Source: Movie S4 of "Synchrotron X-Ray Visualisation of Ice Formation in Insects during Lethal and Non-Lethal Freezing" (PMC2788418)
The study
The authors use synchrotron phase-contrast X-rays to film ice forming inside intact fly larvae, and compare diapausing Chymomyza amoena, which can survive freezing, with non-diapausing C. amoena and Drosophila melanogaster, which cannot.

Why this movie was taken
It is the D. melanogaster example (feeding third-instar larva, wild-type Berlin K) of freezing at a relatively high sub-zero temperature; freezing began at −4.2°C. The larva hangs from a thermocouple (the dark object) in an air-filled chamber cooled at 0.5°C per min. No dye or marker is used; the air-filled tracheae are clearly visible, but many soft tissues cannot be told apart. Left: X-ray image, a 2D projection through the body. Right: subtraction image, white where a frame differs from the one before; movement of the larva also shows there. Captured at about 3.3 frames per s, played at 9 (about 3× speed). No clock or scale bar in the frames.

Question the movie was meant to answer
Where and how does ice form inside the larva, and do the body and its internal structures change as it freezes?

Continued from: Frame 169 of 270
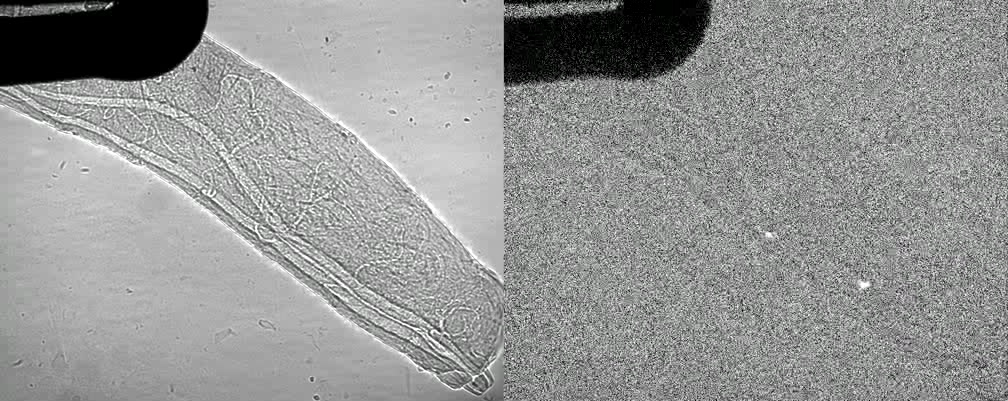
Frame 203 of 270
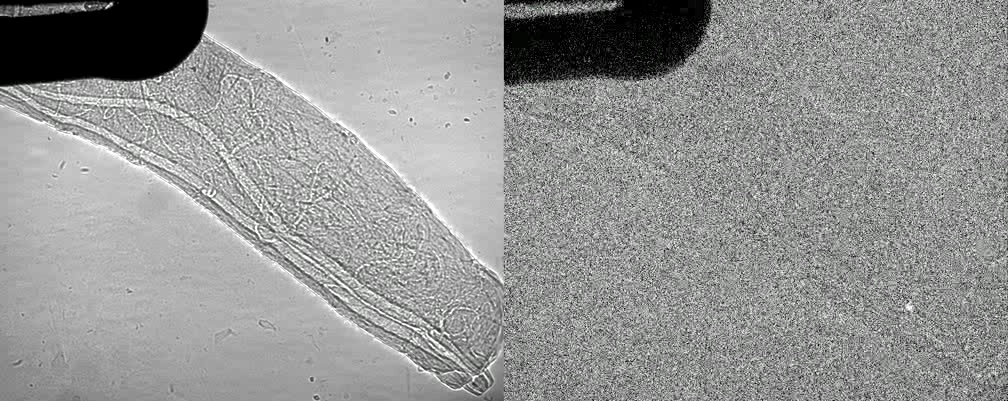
The larva has probably frozen through most of its connected fluid, leaving a few small pockets to change sporadically over these 10 s. Only isolated spots appear, with no connected front: first at the body wall away from the trunks and near the looping branch, then nearer the thermocouple, then over the inner trunk in mid-body, then at a few scattered sites, and finally along that trunk just short of the posterior coil. This return to scattered sites corrects my last note: activity had not settled on the airways.

Most spots last only a frame or two, as an abrupt event would. Two last longer: one by the looping branch persists for about 1 s and shifts slightly, and one over the inner trunk in mid-body stays lit for about 1.5 s with a peak partway through. A pocket freezing gradually, or adjoining compartments freezing in turn, would fit, perhaps in fat body, but so would repeated small shifts of a trachea or gas bubble.

The coarse tissue texture persists, the trunks stay open, and the outline holds, with at most a faint displacement trace along the trunks. Any lethal injury is therefore probably at the cellular scale, which this movie cannot resolve.

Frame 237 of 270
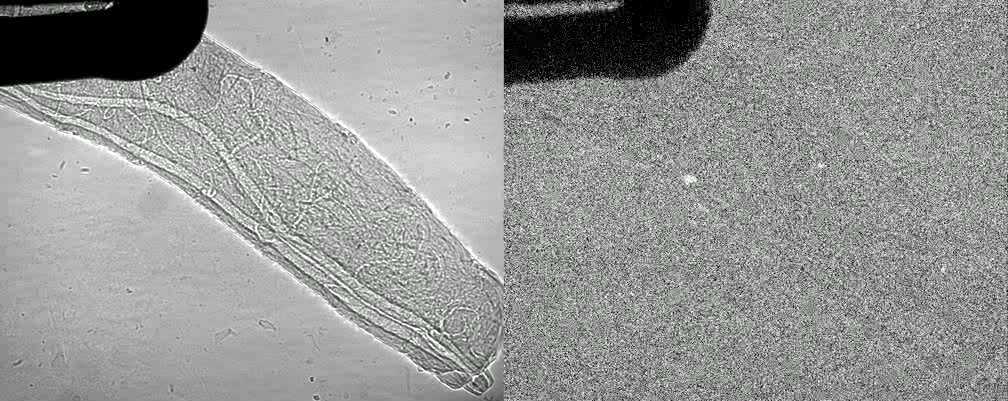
Residual pockets in the larva probably keep freezing, but sparsely. The spot along the inner trunk just short of the posterior coil lingers for about 1 s, a few weak ones follow near the body wall away from the trunks, and most images between are quiet. Near the end a clear spot stays lit for about 1 s in the tissue just beyond the looping branch. As it goes out, others appear together: the strongest where the outer trunk runs close to the body wall, another beside the fine mid-body branches. They sit far apart with no signal joining them, so they look like independent events rather than one setting off its neighbour.

The spot beyond the looping branch lasts too long for a single jolt, which suits a small compartment freezing gradually or something shifting repeatedly. The outer-trunk site is in a part of the body where the zone of change was active nearly a minute earlier. A compartment sealed off from that ice, such as a cell, could stay liquid until slow cooling finally seeds it. Because the spot overlies a trachea, a jolted wall or moving gas bubble fits too.

The tissue stays coarse, the trunks open and the outline steady, so late freezing adds no visible deformation.

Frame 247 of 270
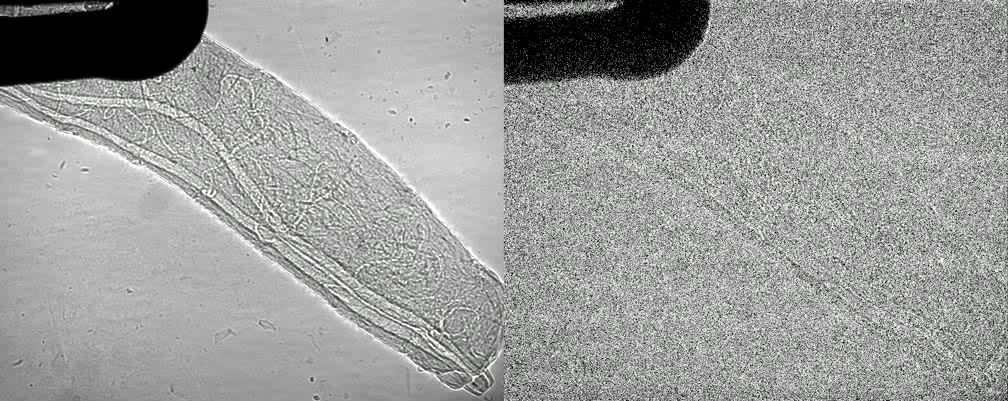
The larva probably goes through one more short bout of local freezing and then falls quiet again, with no connected front. The site by the outer trunk dims, brightens again more weakly nearly 2 s after its first flash, then fades. The one beside the fine branches lingers for about 1 s with a slight shift. A third, near the opposite body wall short of the posterior coil, strengthens from a faint trace, flickers for about 1 s and vanishes. All three are gone soon after 2 s.

These repeats show that a site can change over several frames, perhaps as ice enters adjoining compartments, rather than in a single abrupt event. Three distant sites active together could be chance, or could share a trigger such as a small pressure change. Jolted tracheae or moving gas remain possible.

A faint trace along the trunks ends the interval, but it comes with brightening of the empty air, so beam fluctuation may explain it and some of my earlier late "displacement". Tissue texture, open trunks and outline are unchanged.

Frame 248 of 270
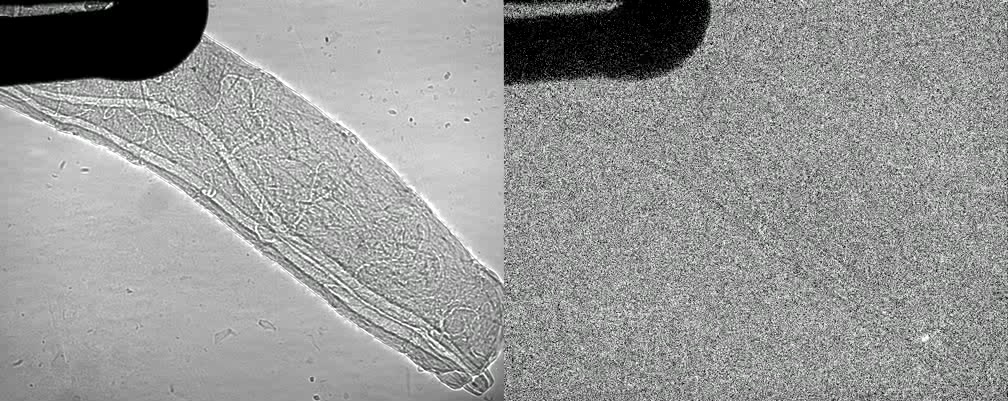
The larva is probably still freezing, or shifting, at isolated sites, so the quiet at the end of the last bout was another pause. In this 0.3 s step one compact spot appears over the posterior trunks, just short of the tracheal coil, where the previous image showed no distinct signal. It has no front or neighbouring spots, which suits a small pocket of haemolymph or tissue beside the airway freezing late. Because it overlies the trunks, a jolted wall or a moving gas bubble fits equally well, and one frame cannot separate them.

The faint trace along the trunks weakens almost to noise, so it was either a very slight, brief displacement or beam fluctuation, and not sustained pushing by ice. Elsewhere the body shows no clear change: the coarse tissue texture, open trunks and outline persist, so this event causes no visible deformation.

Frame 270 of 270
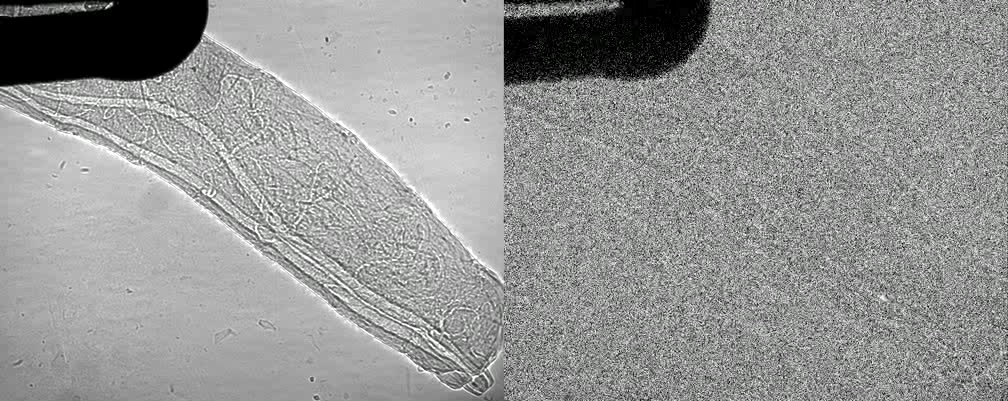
The larva is probably still freezing in a few isolated pockets when the movie ends, but activity has become very sparse. Over these roughly 7 s, a compact spot appears at the body wall away from the trunks, short of the posterior end, drifts slightly and is gone within about 1 s. Several quiet images follow, then a spot lights up over the inner trunk just before the posterior coil, holds for more than 1 s and is still present, weaker, in the last image. That persistence suits a small compartment freezing gradually, though a shifting tracheal wall or gas bubble would look the same. A faint trunk trace is too close to beam fluctuation to call displacement.

Across the whole movie, the probable sequence is ice spreading from the thermocouple end toward the posterior, then scattered late events for over half a minute. The tissue stays coarse and the body remains bent and slightly wider than before freezing, yet the trunks stay open and nothing visibly ruptures. Death in this species therefore need not involve gross damage; cellular injury is plausible, and in freeze-sensitive larvae of a related fly, freezing outside the cells harms muscle mitochondria [PMC10880108]. The movie shows neither such injury nor the completion of freezing.

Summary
A fly larva is a flexible cuticle bag in which haemolymph bathes the organs and air-filled tracheae, so ice that starts in one place can spread through connected fluid. The larva was smooth inside and still until about 7 s. Its free half then swung sideways, fastest near 9 s and slowing over the next several seconds, until it had moved about a tenth of the body's width toward the flank away from the trunks. As the swing peaked, needle-like grain, probably ice, appeared in tissue beside the thermocouple.

From about 12-16 s the diffuse subtraction signal resolved into a moving zone. It crossed over half the visible body at a fairly steady pace, neared the posterior by 36 s and left coarse, feathery tissue. Behind it, compact spots lit up from about 25 s. They continued at changing sites after the zone faded near 40 s, became sparse after about 51 s and had not stopped at 82 s. The main trunks stayed open throughout.

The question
The movie answers partly. Ice probably entered view at the thermocouple end by frame 31 and advanced to the posterior (frames 45–121), in patches at its edge, followed by scattered local events. The nucleation site is hidden, perhaps in the gut, where insect freezing often starts [PMC9860888], and projection cannot separate haemolymph from gut or fat body.

The body does change. It bends as ice appears (frames 25–55), and widens by 5–6% in the thermocouple half, in step with the passing zone, but little at the rear. Its length hardly changes. Inside, tracheae are displaced, soft tissue turns coarse and fine branches become hard to trace (compare frames 1, 55, 127 and 270), but the main trunks are not visibly crushed. Neither the cause of death nor the completion of freezing is shown.

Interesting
First, the body bends about a second before grain is visible. Haemolymph may transmit expansion pressure ahead of the ice. A second D. melanogaster larva, frozen at −21.6°C, and a non-diapausing C. amoena also shift at the start of freezing, which favours ice over a chance muscle contraction. I am sure of the movement, moderately sure of its cause. Filming the whole larva with its temperature trace, with muscles paralysed, would test it.

Second, spots continue for about 40 s after the main zone fades, during which the chamber cools only about 0.35°C. Most last a frame or two, but some persist for a second or more, and one spread both ways along a line near a fine trachea. Fat-body cells freezing individually is one reading, yet mouse embryos cooled at the same 0.5°C per min showed no late freezing inside cells [PMC5042431], and tracheal jolts or moving gas fit too. Confidence is low. Cryomicroscopy of labelled fat body and air-filled tracheae would separate them.

Third, fine tracheae fade while the trunks stay open. Crystal texture may merely mask them, or fluid or ice may enter or compress them. Some of the finest already look faint before the texture reaches them, though movie compression may contribute. I am sure they become harder to see, not why. Tomography before, during and after freezing, followed through thawing, could show whether their air is lost.

